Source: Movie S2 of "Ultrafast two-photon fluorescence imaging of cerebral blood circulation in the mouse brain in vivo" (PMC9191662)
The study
The authors add an ultrafast line-scanning module (FACED) to a two-photon microscope and use it to film blood flow in the cortex of living mice through a cranial window over the left visual cortex (V1).

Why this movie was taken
It is part of a survey of flow in vessels at different cortical depths. It shows capillaries 430 µm below the dura in a wild-type (C57BL/6J), head-fixed mouse, awake as for the paper's imaging unless stated otherwise. Blood plasma is labelled with an injected dextran-conjugated dye (FITC or Rhodamine B; which one is not stated for this movie) and appears bright; red blood cells are unlabelled and appear as dark objects within it. Single greyscale panel, one focal plane. Vessel parts slightly above or below that plane look dimmer, and illumination along the scan line is not uniform. Acquired at 1,000 frames per second; the printed clock runs from 0.000 to 4.986 s. The file has 5,000 frames but only about 500 distinct ones, so many are repeats. Field of view 50 × 100 µm; no scale bar is visible.

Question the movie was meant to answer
How does blood move through each of the visible capillary segments over time, and does its motion differ between segments or change during the recording?

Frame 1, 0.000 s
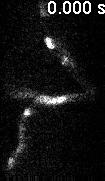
These are capillaries deep in the visual cortex, the thin endothelial tubes where oxygen leaves red cells for neurons and glia. In capillaries generally, the lumen is about as wide as a red cell or narrower, so the cells deform and pass in single file with plugs of plasma between them. Pressure differences between feeding arterioles and draining venules drive the flow. Because each branch has its own resistance, and cells divide unevenly at junctions, neighbouring segments can differ in speed, cell spacing and even direction. Millisecond sampling should let single cells be followed to test this.

At this instant, labelled plasma is unevenly distributed among three visible stretches. The oblique capillary holds a short, compact plasma plug and a weaker patch further along; the dark gap between them probably contains one or more red cells. The transverse capillary carries a longer, nearly unbroken plasma column, so few red cells seem to occupy its middle. The limb running away from it has a small plasma pocket at its near end and fainter plasma beyond, which could mean packed cells or a vessel leaving the focal plane. The oblique and transverse segments seem to converge, and the limb may also join, but neither junction is clear. One frame cannot reveal flow direction, speed or stalling.

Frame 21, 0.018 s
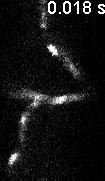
Blood is flowing in every visible segment, and the streams converge. In the oblique capillary, the compact plasma plug and the weaker patch ahead of it both advance toward the transverse vessel's far end. In the limb, a plasma pocket travels up and merges with the transverse column, which now shows that these two vessels join. Plasma from the other arm of the transverse vessel also creeps toward this junction, while the main column shifts away from it toward the oblique capillary. A dark gap opens behind that column, probably red cells entering from one or both inlets.

The clearest features move about 4-6 µm in 18 ms, or roughly 0.2-0.35 mm/s, within the range known for cortical capillaries. The merging suggests the collecting, venous side of the network, with blood probably leaving out of plane where the oblique and transverse vessels approach. Because this file shows distinct images only about every 10 ms, tracking is coarser than I first implied, and differences between segments remain uncertain.

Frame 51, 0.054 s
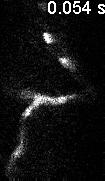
Flow continues in the same directions, with no sign of stalling or reversal. In the oblique capillary, a second plasma plug enters behind the first and brightens as it comes into focus. The two advance about 7 and 9 µm in 36 ms (roughly 0.2-0.25 mm/s), separated by a persistent dark interval. This fits single-file transport, with one or more red cells probably filling that interval. The front plug also loses its compact form, perhaps because the cells bounding it change spacing or the vessel leaves focus.

In the limb, the rear of a plasma pocket travels about 12 µm toward the junction (near 0.33 mm/s) as its front merges with the transverse column. The first transverse column has moved on, and another replaces it. This repeated delivery strengthens the case for convergence. The limb may be faster than the oblique capillary, but its lower plasma plug shifts less clearly, so the difference is tentative. Plasma in the transverse vessel's other arm remains too faint to measure.

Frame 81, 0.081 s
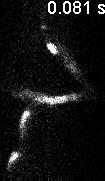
Converging flow continues, and the junction now shows its inlets supplying the shared channel in turn. As the limb's earlier pocket joins the transverse column, a dark gap isolates the next pocket, probably red cells at the limb's mouth. Plasma from the transverse vessel's other arm meanwhile becomes continuous with the column, supporting that arm as a second inlet.

That next limb pocket tightens and climbs at about 0.3-0.4 mm/s, while a new plug enters behind it more slowly, though its motion into focus confuses the estimate. Beyond the junction, the column's leading part may move faster (near 0.6 mm/s over one interval), as expected if two inflows share a similar lumen.

The oblique capillary stays steady: its compact plug advances about 6 µm in 27 ms (0.2 mm/s), and a faint third pocket follows. The plasma ahead spreads toward the convergence and dims, probably through shifting cell spacing or vessel depth.

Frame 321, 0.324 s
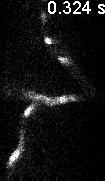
Blood keeps one direction in every segment over this quarter-second, but the oblique capillary briefly slows almost to a halt. Its plugs move at about 0.38 mm/s near 0.1 s, ease to 0.15-0.2 mm/s, then creep at only 0.05-0.09 mm/s from about 0.18 to 0.216 s before returning to about 0.2 mm/s. Plugs along its visible length slow and restart together, as expected when red cells and plasma move as one file. The limb eases too, to 0.23-0.35 mm/s, but does not stop. A shared fall in driving pressure may therefore contribute, while the near-halt itself probably reflects extra resistance within or upstream of the oblique branch.

Red-cell spacing also changes: the limb delivers long plasma pockets at some moments and short ones at others, probably because cells are shared unevenly at upstream branches. At its mouth, plasma repeatedly joins the transverse column and is then cut off by a dark gap, at intervals of roughly 40-90 ms. A pocket spacing near 20 µm at 0.3 mm/s predicts a similar interval, so this probably reflects successive cells or small trains. At times both inlets are continuous with the column, so my "in turn" description was too strict.

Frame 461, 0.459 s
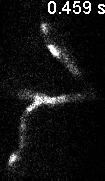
Flow still converges through all visible segments, but the oblique capillary swings from almost stopped to its fastest so far. Its cell train moves at about 0.25-0.3 mm/s, creeps at only 0.05-0.09 mm/s for about 18 ms near 0.37-0.39 s, then accelerates to about 0.5 mm/s between 0.414 and 0.459 s. Plug replacement cannot explain the hold: with plugs about 11 µm apart, it would require a sudden jump above 1 mm/s. This is therefore a second brief slowing like the one near 0.2 s.

The limb changes much less, staying at 0.35-0.48 mm/s, slightly above my earlier estimate. Pockets reach its mouth about 50-80 ms apart, as expected for a train spaced near 20 µm.

At the end the oblique capillary briefly matches the limb, so the limb is not faster at every moment. A heartbeat pressure wave should affect both vessels, so the hold, seen only in the oblique branch, fits changing red-cell resistance within or upstream of it better. The cause is not visible.

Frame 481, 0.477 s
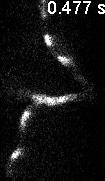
Flow in the oblique capillary stays fast, and its cell train moves as a unit. Two plasma plugs each advance about 7 µm in 18 ms (near 0.4 mm/s) with their spacing held near 13 µm, as expected when red cells and plasma travel in single file. The similar shift at each step supports a real speed-up rather than plug replacement. Another plasma stretch enters behind them.

In the limb, a dark gap, probably red cells, follows one pocket into the junction and separates it from the next. The limb's pattern as a whole moves at about 0.35-0.4 mm/s. The rear of that second pocket climbs faster than its front, so the pocket shortens, perhaps as cells close up or focus changes. The lowest pocket shifts only about 3 µm; since this limb is one continuous channel, the lag may reflect tilt in depth.

Faint plasma now nearly bridges the oblique capillary and the transverse vessel's far end, modestly supporting convergence there.

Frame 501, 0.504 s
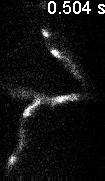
Flow continues through every segment, and the oblique capillary stays fast for most of this interval. Its plugs cover about 10-11 µm in 27 ms (near 0.4 mm/s), with successive steps of about 0.45, 0.41 and 0.32 mm/s. The shorter last step suggests slight easing, probably from small changes in driving pressure or red-cell resistance, but it could be a passing fluctuation. The next plug follows about 12-13 µm behind, so single-file order holds. The leading plug spreads and dims where earlier plugs did, favouring a fixed cause, such as the vessel widening or leaving focus, over chance changes in cell spacing.

In the limb, the upper pocket's rear climbs about 7-9 µm (near 0.3 mm/s) as its front meets the transverse column, whose own rear moves on. A faint neck between them probably marks red cells passing the junction. The lowest pocket stretches forward and fades as another enters behind it, so its earlier apparent lag was probably not a true slowing of the limb.

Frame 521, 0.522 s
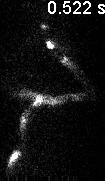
The oblique capillary has not continued to slow: its most compact plasma plug advances about 7 µm in 18 ms (near 0.38 mm/s). This revises the easing I suggested to a brief fluctuation or measurement error. The plug ahead covers about 6 µm while spreading and dimming, so its centre is less certain, but spacing stays near 11-12 µm and single-file order holds. Another plug enters behind.

In the limb, the upper pocket's rear travels about 7-8 µm (near 0.4 mm/s) into the junction, and the next pocket follows at a similar pace across a dark gap, probably containing red cells. The limb and oblique capillary are therefore moving at nearly matched speeds. The lowest pocket brightens and lengthens but shifts little, again fitting plasma entering focus rather than a local stall.

At the junction, plasma from the limb and the transverse vessel's other arm is present together and fills the earlier faint neck. Downstream, the compact column dims into a mottled stretch, probably because arriving red cells displace plasma there, though depth may contribute.

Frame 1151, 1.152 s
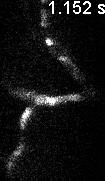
Every segment remains perfused over these 0.63 s, with no reversal. The oblique capillary averages about 0.30 mm/s but swings between roughly 0.14 and 0.5 mm/s: it is fast near 0.53 and 0.62 s and slow for moments near 0.56, 0.84 and 1.04 s. The limb averages about 0.42 mm/s and varies proportionally less. The limb is therefore usually faster, even though the oblique capillary catches up at times. The shared channel moves faster than either, near 0.6 mm/s, as expected where two inflows join.

Red-cell spacing clearly varies. The limb's plasma is sometimes continuous with the shared channel, as near 0.62 and 1.04 s, and sometimes cut off by a dark gap, probably red cells at its mouth, as at 0.84 s and now. Such gaps typically come about 40 ms apart. Near 0.94 s, a gap also divides plasma within the shared channel, suggesting cells passing downstream.

The compact bright plug often found at nearly the same place in the oblique capillary is renewed by successive plugs, which probably brighten as they cross best focus, then dim downstream. This strengthens the fixed-depth explanation. The longer upstream plasma stretch now visible probably reflects wider cell spacing.

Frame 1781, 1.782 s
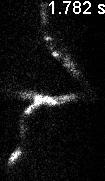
All segments stay perfused across these 0.63 s, with changing red-cell trains and no reversal or near-halt. The oblique capillary moves at about 0.27 mm/s (0.17-0.41), while the limb averages about 0.40 mm/s, so the limb usually remains faster. At the very end the limb dips to about 0.2 mm/s while the oblique capillary holds near 0.3 mm/s, showing that each branch can slow without the other.

The limb alternates between plasma continuous with the shared channel (near 1.25 and 1.57 s, and now) and pockets cut off at its mouth, probably by red cells (near 1.36, 1.47 and 1.67 s). Such gaps arrive about every 45 ms. Its far end sometimes carries a compact plug nearly as bright as the pocket near the junction, and sometimes a longer, fainter stretch. That end can therefore give a strong signal, so I relied too much on depth there; local cell packing probably contributes.

The oblique capillary's plugs remain about 9-13 µm apart, consistent with one red cell or a short train per gap. They appear sharp over a longer stretch than the single place I described, but plasma downstream is always diffuse, still favouring depth or vessel widening there.

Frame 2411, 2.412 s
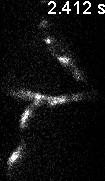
The capillaries remain perfused for another 0.63 s without reversal, but the oblique capillary becomes unsteady. It averages about 0.23 mm/s and slows to 0.05-0.1 mm/s near 2.04-2.09 s, again near 2.13-2.16 s, and as the interval ends, with a fast phase up to about 0.48 mm/s near 2.27 s. The limb averages 0.38 mm/s and keeps flowing through these slow moments; its own dip, to about 0.14 mm/s near 1.79 s, comes while the oblique capillary moves normally. Such independent changes point to resistance or flow sharing within each branch rather than one common pressure change.

The limb's plasma joins the shared channel near 1.78, 1.88, 2.20 and 2.30 s, with gaps in between, including one near 2.10 s, and only a faint neck connects it now. A gap also divides plasma within the shared channel near 2.20 s. The column there is now shorter and weaker while plasma in the other arm is clearer, probably because more red cells occupy the channel. The limb's middle stays dim whatever plasma lies on either side, suggesting that it bends out of focus, though uneven illumination could contribute.

The oblique capillary's two main plugs are about 9-13 µm apart. Downstream, a separate plasma patch appears near 2.30 s, so "always diffuse" was too strong: some cell-plasma order survives there.

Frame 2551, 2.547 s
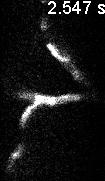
The oblique capillary starts nearly halted and then restarts, while the limb flows throughout. Until about 2.439 s the oblique plugs creep at only 0.06-0.08 mm/s, too small a shift at each step for one plug to have replaced another. The file then accelerates to nearly 0.5 mm/s near 2.47 s and settles at 0.2-0.3 mm/s. A long plasma stretch enters, its rear and front advancing about 11 and 13 µm in 45 ms. It now forms a nearly unbroken column some 13 µm long, probably a wide interval between red cells, possibly created by uneven sharing upstream.

The limb moves at about 0.4 mm/s (0.29-0.51) and is fastest relative to the oblique capillary during the near-halt, so resistance in or upstream of the oblique branch explains the pause better than a shared pressure drop. Plasma merges with the shared channel, is cut off near 2.457 s, merges again and is cut off near 2.511 s before the broad connection now: roughly 50-60 ms between gaps, probably set by arriving cells.

Faint plasma bridges the limb's middle at several moments, so it does not always "stay dim"; cell packing as well as depth probably hides it.

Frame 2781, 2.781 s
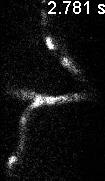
The oblique capillary nearly stops again and then recovers quickly. After its wide plasma interval passes, its plugs slow to 0.05-0.1 mm/s from about 2.60 to 2.637 s, holding almost the same places, then accelerate to about 0.5 mm/s near 2.73 s and fall back to about 0.2 mm/s. The limb keeps moving at 0.35-0.5 mm/s throughout, and is among its fastest while the oblique file is held, so the pause again belongs to the oblique branch or its supply. Plugs about 8-13 µm apart replace the long column and are smallest near 2.66-2.70 s, probably because red cells are packed more tightly, then lengthen again.

The limb's plasma is cut off from the junction near 2.583 and 2.628 s, with a brief join between, connects broadly near 2.70 s, separates again near 2.75 s and is continuous now. During the 2.59 s gap, the other arm's plasma remains continuous with the shared channel, supporting two inlets.

Faint plasma now spans the limb from its far plug to the junction. Even its mouth, bright at 2.547 s, is dimmer, so depth alone cannot explain this; red cells with thin plasma layers around them probably contribute.

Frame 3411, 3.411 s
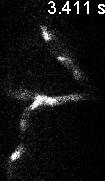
Perfusion continues for another 0.63 s without reversal, and the oblique capillary again alternates between slow and fast phases. It slows below 0.1 mm/s near 2.79-2.82 s, reaches about 0.5 mm/s near 2.85 s, then averages nearer 0.2 mm/s, with short slow moments near 3.24 and 3.31 s. The limb averages 0.37 mm/s and usually stays faster. From about 3.38 s both vessels slow together, the limb to about 0.2 mm/s and the oblique capillary to about 0.11 mm/s, and the shared channel slows too. A fall in driving pressure common to all three would explain this, unlike the earlier slowings confined to one branch.

The limb's plasma joins the shared channel near 2.89 s, is cut off near 2.99 s, probably by a red cell or short train, and is joined again now, with gaps arriving about every 50 ms in between. Near 3.20 s a partial gap divides plasma just beyond the junction, consistent with cells passing downstream. The limb's faint continuous plasma is broken by a dark gap now, supporting changing cell packing.

In the oblique capillary, plug spacing is mostly 10-12 µm and about 15 µm now, suggesting a wider cell interval. Several downstream plasma stretches begin as a thin, slanted edge. This could be plasma beside a deformed red cell, but its recurrence in one place could equally reflect vessel curvature or focus.

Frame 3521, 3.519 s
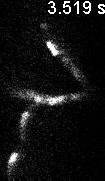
The oblique capillary slows almost to a halt while the limb recovers, the longest of its repeated slowings so far. One compact plasma plug advances about 6-7 µm in the first 72 ms (roughly 0.1 mm/s), then barely 1 µm in the last 36 ms (0.02-0.06 mm/s). The faint plasma behind it slows too, as expected when red cells and plasma move as one file. Replacement by successive plugs is unlikely, since it would require about 0.7-0.9 mm/s.

The limb begins slow as well, at about 0.23-0.3 mm/s until roughly 3.447 s, and the shared channel is then at its slow end. The limb next speeds up to 0.4-0.45 mm/s near 3.49 s, just as the oblique capillary falls toward zero. Its pockets reach the junction with dark gaps between them, probably red cells.

The shared slow start fits a pressure dip acting on all vessels, but not the later near-halt. More likely, resistance then rose within the oblique branch or upstream of it, perhaps as a red cell or leukocyte squeezed through a narrow point or as flow shifted to another branch; no obstruction is visible. Whether this becomes a lasting stall is not yet known.

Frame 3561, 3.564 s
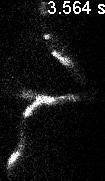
The oblique capillary's near-halt was brief, and its cell train is moving again. Its compact plasma plug hardly shifts for the first 9-18 ms, then advances about 5 µm in the last 27 ms (near 0.2 mm/s). The small plug behind restarts with it about 9 µm back, so the file moves as a unit, and more plasma enters upstream. Recovery within about 50 ms argues against a lasting plug. A red cell briefly resisting passage, or a short redistribution of flow upstream, is more likely than an adherent leukocyte, which other work suggests as a cause of longer stalls, measured in seconds (PMC10495839). The leading plug's front outruns its rear, perhaps as the red cell ahead moves away, or as faint plasma ahead comes into focus.

The limb never pauses: its upper pocket's rear climbs about 11-13 µm in 45 ms (0.25-0.3 mm/s), while its front crosses the junction and fills the shared channel. In the other arm, a dark gap travels toward the junction between stretches of plasma, probably red cells arriving through that inlet.

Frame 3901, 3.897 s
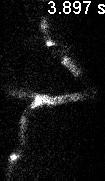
The oblique capillary stays slow after its restart, averaging about 0.20 mm/s, and pauses again briefly. It slows to about 0.08 mm/s near 3.595 s, peaks at about 0.34 mm/s near 3.67 s, then drops to about 0.06 mm/s for some 18 ms near 3.78 s before recovering. The small plug seen at the restart reaches about 9-10 µm further on by 3.618 s, a plausible continuation of the recovery. None of these pauses lasts as long as the one near 3.5 s. The downstream plasma becomes long and faint until 3.726 s, then separates into brighter plugs, probably as cell packing changes.

The limb moves about twice as fast, averaging 0.43 mm/s, and does not slow when the oblique capillary does, so a shared pressure change again explains the pauses poorly. It still delivers plasma intermittently. Its stream is cut off at the mouth near 3.672 s, probably by red cells, and is joined again by 3.789 s. During that gap the transverse vessel's other arm is continuous with the shared channel, so both inlets remain perfused.

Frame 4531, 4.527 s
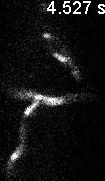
The oblique capillary keeps slowing and recovering, with four brief pauses near 3.92, 4.19, 4.40 and 4.50 s, each about 18-36 ms long and at 0.05-0.1 mm/s. Between them it moves at 0.2-0.34 mm/s, averaging 0.20 mm/s overall. The limb averages about 0.39 mm/s and flows at about 0.4 mm/s during these pauses; its own dip, to about 0.2 mm/s near 4.02 s, comes while the oblique capillary is moving at its usual pace. Recurrence in one branch suggests a persistent feature, such as a narrow point or an upstream branch where cells compete for entry, more than a single unusual cell.

The limb's plasma joins the shared channel near 4.21 s and now, but dark gaps, probably red cells, cut it off near 4.00, 4.11, 4.32 and 4.43 s, among others. While the limb is cut off near 4.00 and 4.32 s, the other arm's plasma is continuous with the channel, again supporting two inlets. Near 4.32 s plasma also spans the limb almost unbroken, probably a stretch with few cells.

In the oblique capillary, plugs mostly 8-13 µm apart give way to stretches about 14-16 µm long near 4.11 and 4.43 s, fitting irregular single-file spacing. The thin slanted edge returns at the same site, modestly favouring vessel geometry or focus over individual cell shape.

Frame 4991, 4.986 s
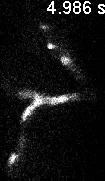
Both inlets still perfuse the shared channel as the recording ends, without reversal. The oblique capillary slows to about 0.09 mm/s near 4.56 s, speeds up to about 0.45 mm/s near 4.72 s, and averages 0.27 mm/s. The limb averages 0.36 mm/s but dips to about 0.2 mm/s near 4.57 s and again near 4.68-4.70 s, when the oblique capillary briefly becomes the faster of the two.

Limb plasma alternately joins the channel, as near 4.608 s, and is cut off by dark gaps, probably red cells, as near 4.63 and 4.761 s. A faint neck links it at 4.833 s, and the broad connection is back now. At the 4.761 s gap the other arm is also weak while the channel stays full of plasma, so plasma delivery by the two inlets does not simply alternate. The oblique capillary's long stretches at 4.527 and 4.680 s give way to short plugs about 10-11 µm apart, probably more closely spaced cells.

Across the movie, flow kept one direction, and the limb was usually faster (typically 0.38 against 0.24 mm/s). The oblique branch repeatedly came almost to rest for 20-50 ms while the limb flowed on. Both vessels also carry a small ripple near 10.8 beats per second, which fits a heartbeat: averages in awake mice are 8-10.6 Hz (PMC12822393).

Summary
These cortical capillaries carry red cells mostly in single file, as dark gaps between plugs of labelled plasma. The limb and the transverse vessel's other arm feed a shared channel, which runs toward the oblique capillary's downstream end. That second convergence, and a venous outlet, are probable but not resolved.

Blood kept one direction for the whole recording. It moved typically at 0.24 mm/s in the oblique capillary, 0.38 mm/s in the limb and 0.57 mm/s in the shared channel. The oblique capillary was the less steady: it sped up to about 0.5 mm/s near 0.42-0.46 s, and again near 2.47, 2.73 and 2.85 s, but about fifteen times it crept below roughly 0.11 mm/s for about 20-50 ms, first near 0.2 s. The longest slow phase, about 3.40-3.54 s, ended almost at rest and then recovered. Cell spacing kept changing, and the limb's plasma was cut off at the junction about every 45 ms, probably by red cells. All segments were still perfused at 4.986 s.

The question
The movie answers most of it. The segments differ: the limb was faster than the oblique capillary in nearly nine of ten steps, although the two matched near 0.5 s and the order briefly reversed at times, as near 4.7 s. Speed also changes within each segment. The oblique capillary's near-halts mostly occurred while the limb flowed at about 0.37 mm/s, and the limb had its own separate dip near 1.79 s. Near 3.4 s, limb, oblique capillary and channel all slowed before only the oblique one nearly stopped; the frames from 3.411 to 3.564 s show this best. A small ripple near 10.8 Hz in the limb and oblique capillary fits the heartbeat. The fainter other arm moves near 0.35 mm/s, less certainly. The moments followed are 9 ms apart, so shorter pauses or reversals could be missed.

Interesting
1. The oblique capillary nearly halted again and again without the limb stopping. I am confident of the events, not their cause. In many pauses the plugs sat at similar places along the vessel, hinting at a fixed narrow point or a junction just upstream where cells meet resistance; this is a guess. Longer recordings with the upstream branch in view, and labelled pericytes and leukocytes, could test it.

2. Two inlets deliver plasma to one channel, sometimes together and sometimes apart. Their cell trains may interact at the junction, one cell delaying another. Convergence is well supported; interaction is a guess, since plasma arrivals in the two inlets are only weakly related here. Labelling red cells and following each one through the junction would test it.

3. Oblique plasma stretches range from short plugs to about 16 µm, so local haematocrit probably fluctuates within tens of milliseconds. This could make oxygen supply uneven. I am moderately sure, since focus also alters apparent length. Counting labelled red cells in a depth stack, with an oxygen-sensitive phosphorescent probe, would test it.

